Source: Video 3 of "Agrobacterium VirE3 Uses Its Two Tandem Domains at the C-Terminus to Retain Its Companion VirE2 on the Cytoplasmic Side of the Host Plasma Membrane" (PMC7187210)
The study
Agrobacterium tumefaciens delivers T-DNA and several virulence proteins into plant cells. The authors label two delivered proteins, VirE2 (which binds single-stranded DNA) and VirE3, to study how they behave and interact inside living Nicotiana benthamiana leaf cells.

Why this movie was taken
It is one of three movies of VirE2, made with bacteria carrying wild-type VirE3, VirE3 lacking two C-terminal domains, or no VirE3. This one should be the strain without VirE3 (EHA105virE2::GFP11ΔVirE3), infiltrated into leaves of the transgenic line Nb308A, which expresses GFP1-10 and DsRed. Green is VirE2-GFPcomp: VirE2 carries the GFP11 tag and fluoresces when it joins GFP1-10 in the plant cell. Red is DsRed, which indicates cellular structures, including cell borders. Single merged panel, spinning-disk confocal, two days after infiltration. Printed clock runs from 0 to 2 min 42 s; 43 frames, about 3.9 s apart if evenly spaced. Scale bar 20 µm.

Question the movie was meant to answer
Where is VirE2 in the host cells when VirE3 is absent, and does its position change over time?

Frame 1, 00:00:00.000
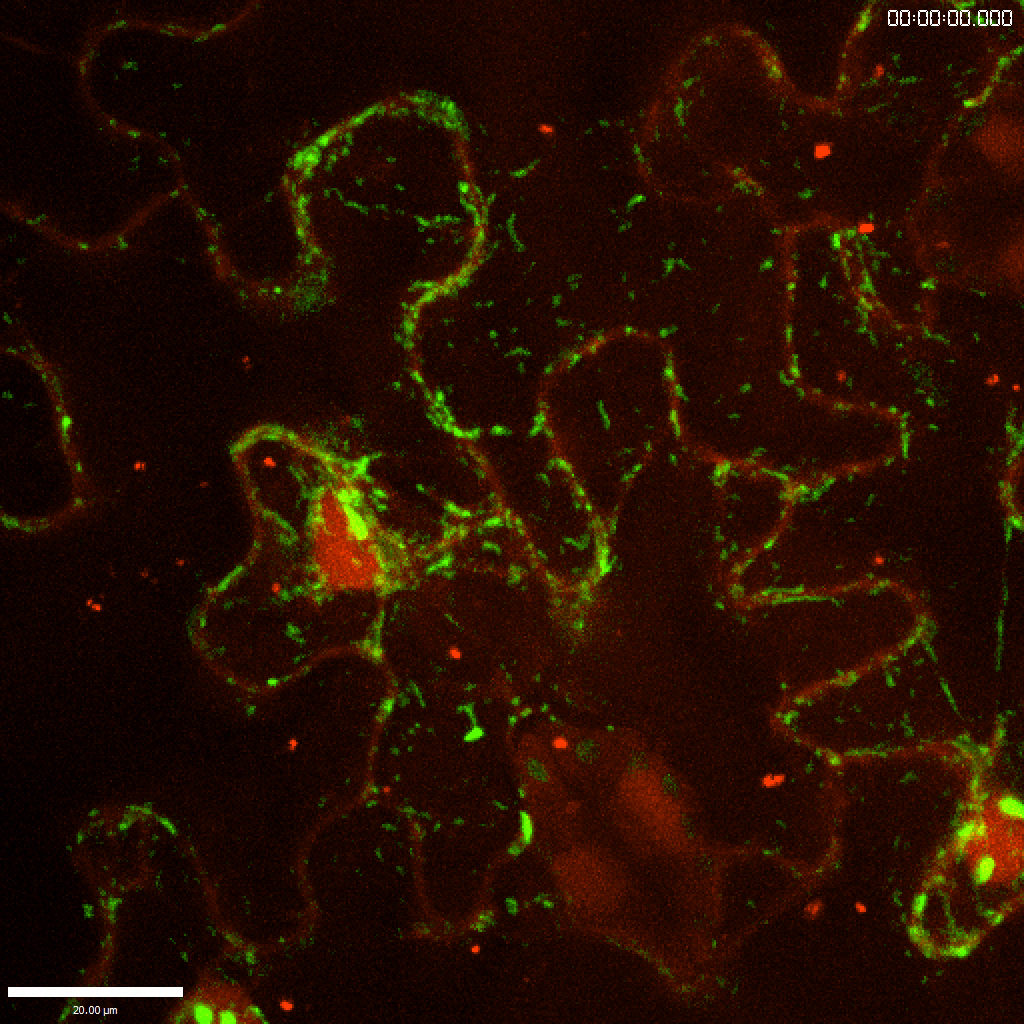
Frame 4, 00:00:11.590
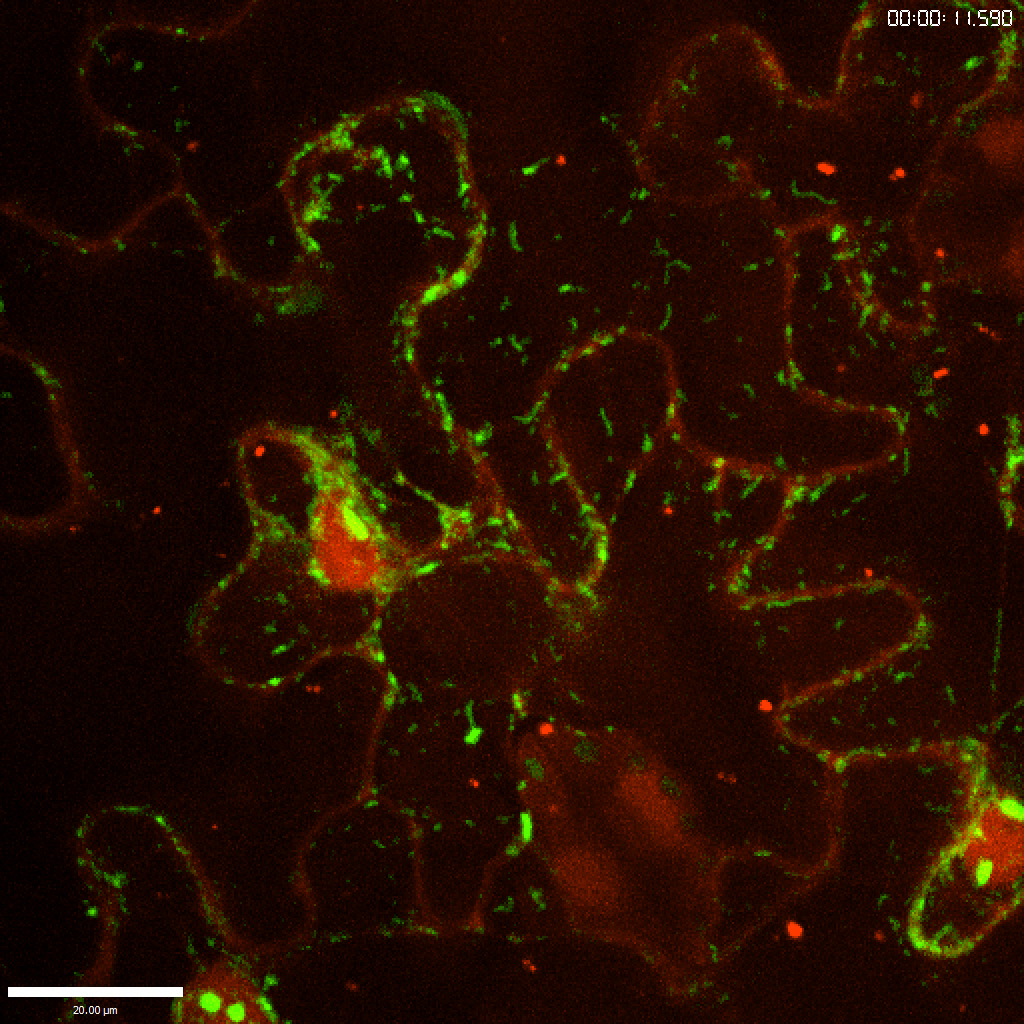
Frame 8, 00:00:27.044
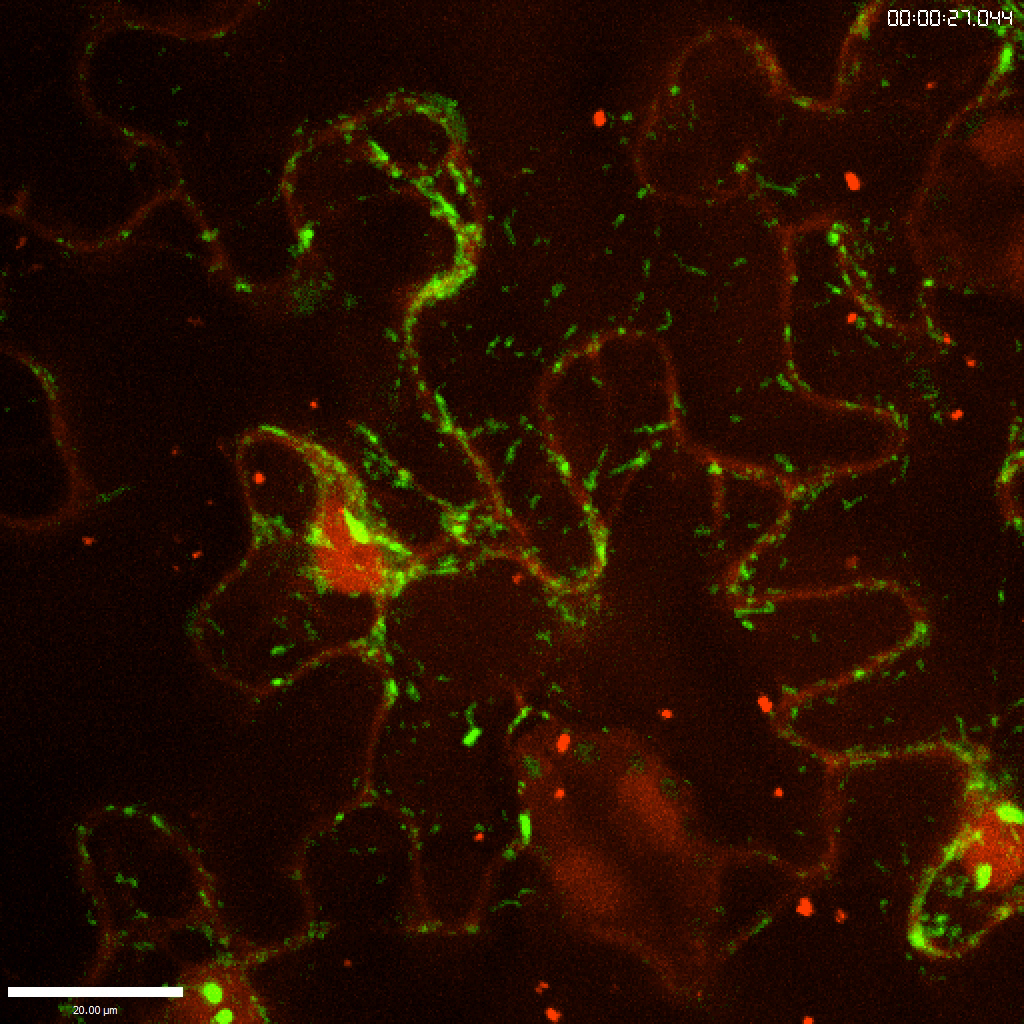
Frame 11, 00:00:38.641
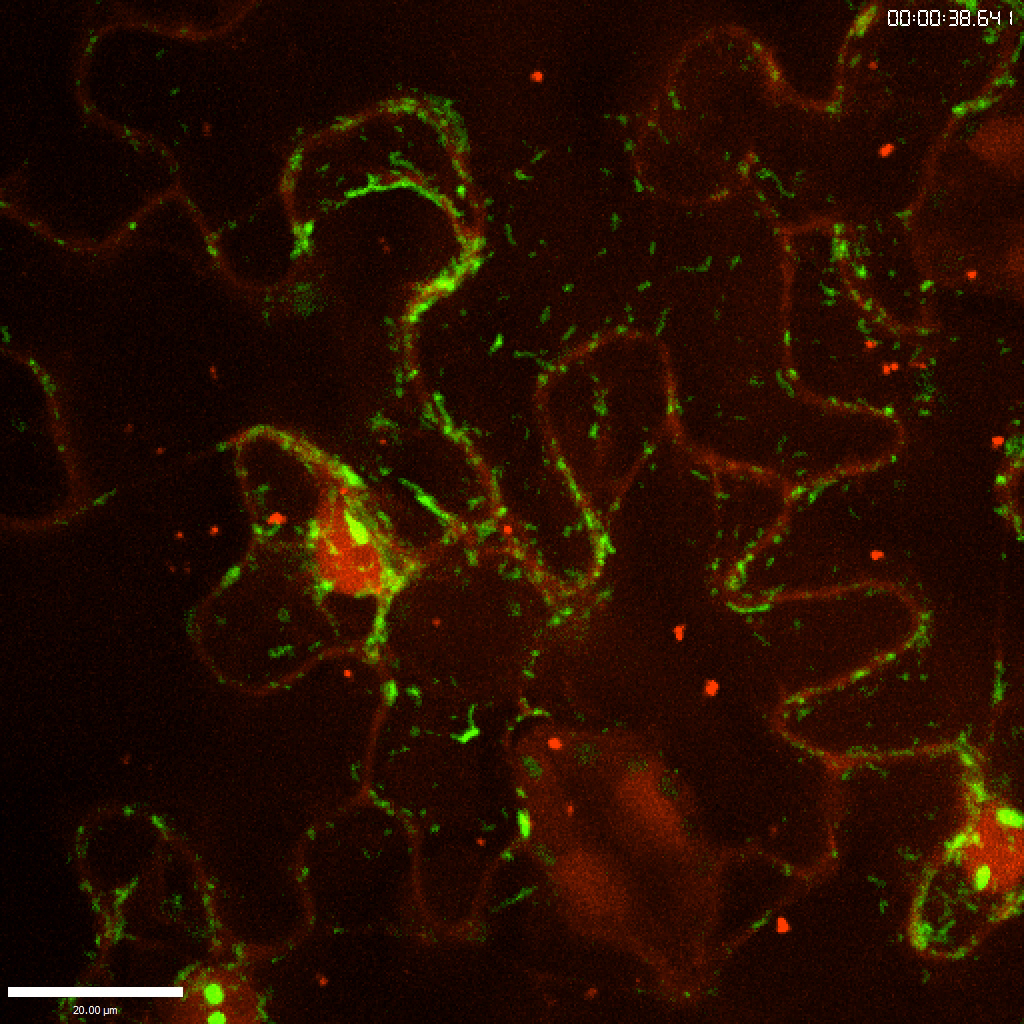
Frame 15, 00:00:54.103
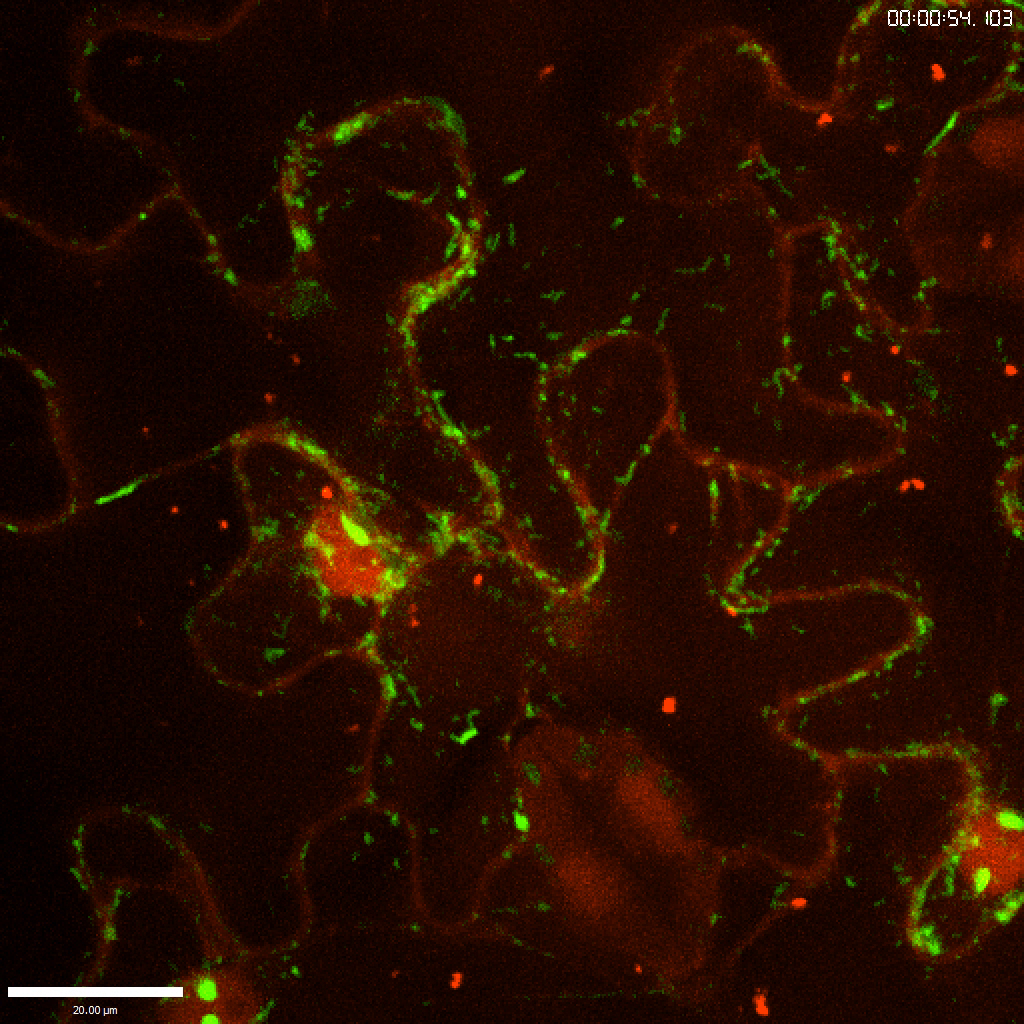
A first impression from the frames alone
Large VirE2 bodies stay with nuclei, with a different shape at each one. Seen: the central nucleus carries one tapered, wedge-like body, roughly 4 by 2 µm, which keeps its orientation throughout. The lower nucleus starts with two rounded bodies that turn together before one is lost from view around frames 14-17. The right-hand nucleus keeps separate bodies. Small VirE2 nearby moves within seconds. Inference: the association is stable and does not need VirE3. The angular central body could be a bundled or paracrystalline VirE2 assembly and the round ones a different state, or the same object may look different by orientation. Inside or against the envelope is unresolved.

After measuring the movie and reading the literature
Bacterial VirE2 lumps stay with plant nuclei
In leaf cells exposed to Agrobacterium, VirE2 formed micrometre-sized round, rod-like or ribbon-like lumps at all 10 clearly visible nuclei in three movies, with or without its partner VirE3; whether the lumps lie inside the nucleus or against its surface cannot be told.

First, what failed. I tried to show that the bodies lie inside nuclei by looking for missing DsRed beneath them. The apparent holes came from assuming that the two colours add. They do not: saturated green gives the same red value over different dark backgrounds, and over nuclei the red matches its surroundings. That evidence is withdrawn. Inside or against the envelope is unresolved, as the first reader said. A z-stack with an envelope marker is needed and is not available.

What is seen holds well. In the movie assigned to bacteria without VirE3, large saturated VirE2-GFP bodies stay with 3 of 3 clear nuclei. The central one measures about 3.7 by 1.3 µm and keeps its angle. Two bodies on the right nucleus travel about 3 µm together. Two round bodies at the lower edge turn through about 80 degrees as a pair. The second of these does not vanish; it slides out of the picture.

The other movies repeat it: 2 of 2 clear nuclei with normal VirE3 and 5 of 5 with VirE3 lacking its binding domains. Thus 10 of 10 clear nuclei carry bodies, in one field per strain, and 10 of 10 bodies chosen for tracking lasted all 43 frames. Three of four tested keep their place relative to the nuclear centre; the central S3 body did not pass that test. The bodies do not need VirE3, if file labels are right.

Shape does not belong to each nucleus: 3 of 10 nuclei, none in S3, hold clearly different forms together. Four of ten tracked bodies, all in S1/S2, are ringed by nuclear red, which favours an interior position; none of the four in S3 is. Whether forms are packing states, viewing angles or nucleolar labelling is untested, and saturation hides any texture. Crystal order is speculation.

A generic inclusion of the GFP1-10 plant line is less likely, because labelled VirE3 in that line shows no comparable nuclear bodies (Fig. 5A). A VirE2-specific tag effect remains possible.

Fig. 4A shows bright green over nuclei without comment, and the passages read mention nuclear targeting only. The nearest opened paper, PMC8213393, reports that earlier split-GFP work found a few nuclear VirE2 filaments, and argues that only cytoplasmic VirE2 helps transformation. What is left as new is modest: compact, minute-stable, sometimes mixed-shape bodies at nuclei in all three VirE3 backgrounds. The original 2014 paper could not be opened and might already show them.

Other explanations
1. Cytoplasmic aggregate against, above, below or in a fold of the envelope: about 40% overall, about 50% for S3 central and right bodies. For: 0 of 4 S3 bodies fully ringed; no red exclusion once the merge is understood. Against: 4 of 10 bodies fully ringed in one plane. Needs a z-stack with an envelope marker; cannot be run.
2. Round bodies are labelled nucleoli: about 15%. For: round, right size. Against: rods and ribbons of similar brightness; two bodies in one nucleus. Needs a nucleolar marker; cannot be run. The DsRed-poor patches I first cited are too faint to use.
3. One kind of object at different angles: not excluded, about 35% for round versus rod. The lower pair turned about 80 deg in-plane, which is no test. The round bodies (1.8-2.0 µm) are wider than rods (1.2-1.3 µm), but saturation inflates width. Does not easily explain the S1 ribbons.
4. Tag-driven clumping: about 20%. Against a generic GFP1-10 inclusion: VirE3-GFPcomp in the same plant line shows no comparable body over nuclei (Fig. 5A, a check, by eye at published resolution). VirE3 is membrane-anchored, so this does not exclude VirE2-specific tag effects. Needs untagged VirE2 detection; cannot be run.
5. Drift, duplicated frames or noise: under 3%.

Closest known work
Nearest opened: PMC8213393 (passages). It says Li et al. 2014, with this split-GFP approach, saw VirE2 filaments mainly in cytoplasm and a few in the nucleus. Its own VirE2-Venus was cytoplasmic, and only cytoplasmic VirE2 aided transformation. Same: VirE2 assemblies, sometimes nuclear. Left as new: compact round/rod bodies, mixed forms at one nucleus, persistence over 2-3 min, presence in all three VirE3 backgrounds.
- Li et al. 2014 Plant J: not opened, not found by search; it could already show these bodies.
- PMC5389803 (passages): cites split-GFP VirE2 in cytoplasm and nucleus; VirE2 without VirE1 makes poorly soluble filaments.
- PMC5824935 (passages): VirE2 moves to the nucleus along ER/actin; explains arrival, not lumps.
- PMC3937733 (passages): VirE2 filaments in yeast with microtubules.
- PMC2253637 (passages): stiff VirE2-DNA rods in vitro, molecular scale.
- Li, Tu and Pan 2018 Cell Rep: not opened.

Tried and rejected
- DsRed holes as proof of an interior position: withdrawn. A pixel-noise test was inconclusive (slopes 0.12-1.33); the background-binned test showed maximum-like merging.
- "Nuclei without a green body are visible": my earlier statement, withdrawn; only dim DsRed areas of uncertain identity lack one.
- Faint DsRed-poor patches as separate nucleoli: withdrawn as too weak.
- Second lower body disappearing: rejected; it leaves the field.
- One shape per nucleus: rejected; 3 of 10 nuclei are mixed.
- Specific to loss of VirE3: rejected; S1 and S2 also have bodies.
- S3 central body fixed to the nuclear centre: not shown (SD 0.43 µm).
- Intensity change or exchange: unmeasurable, saturated.

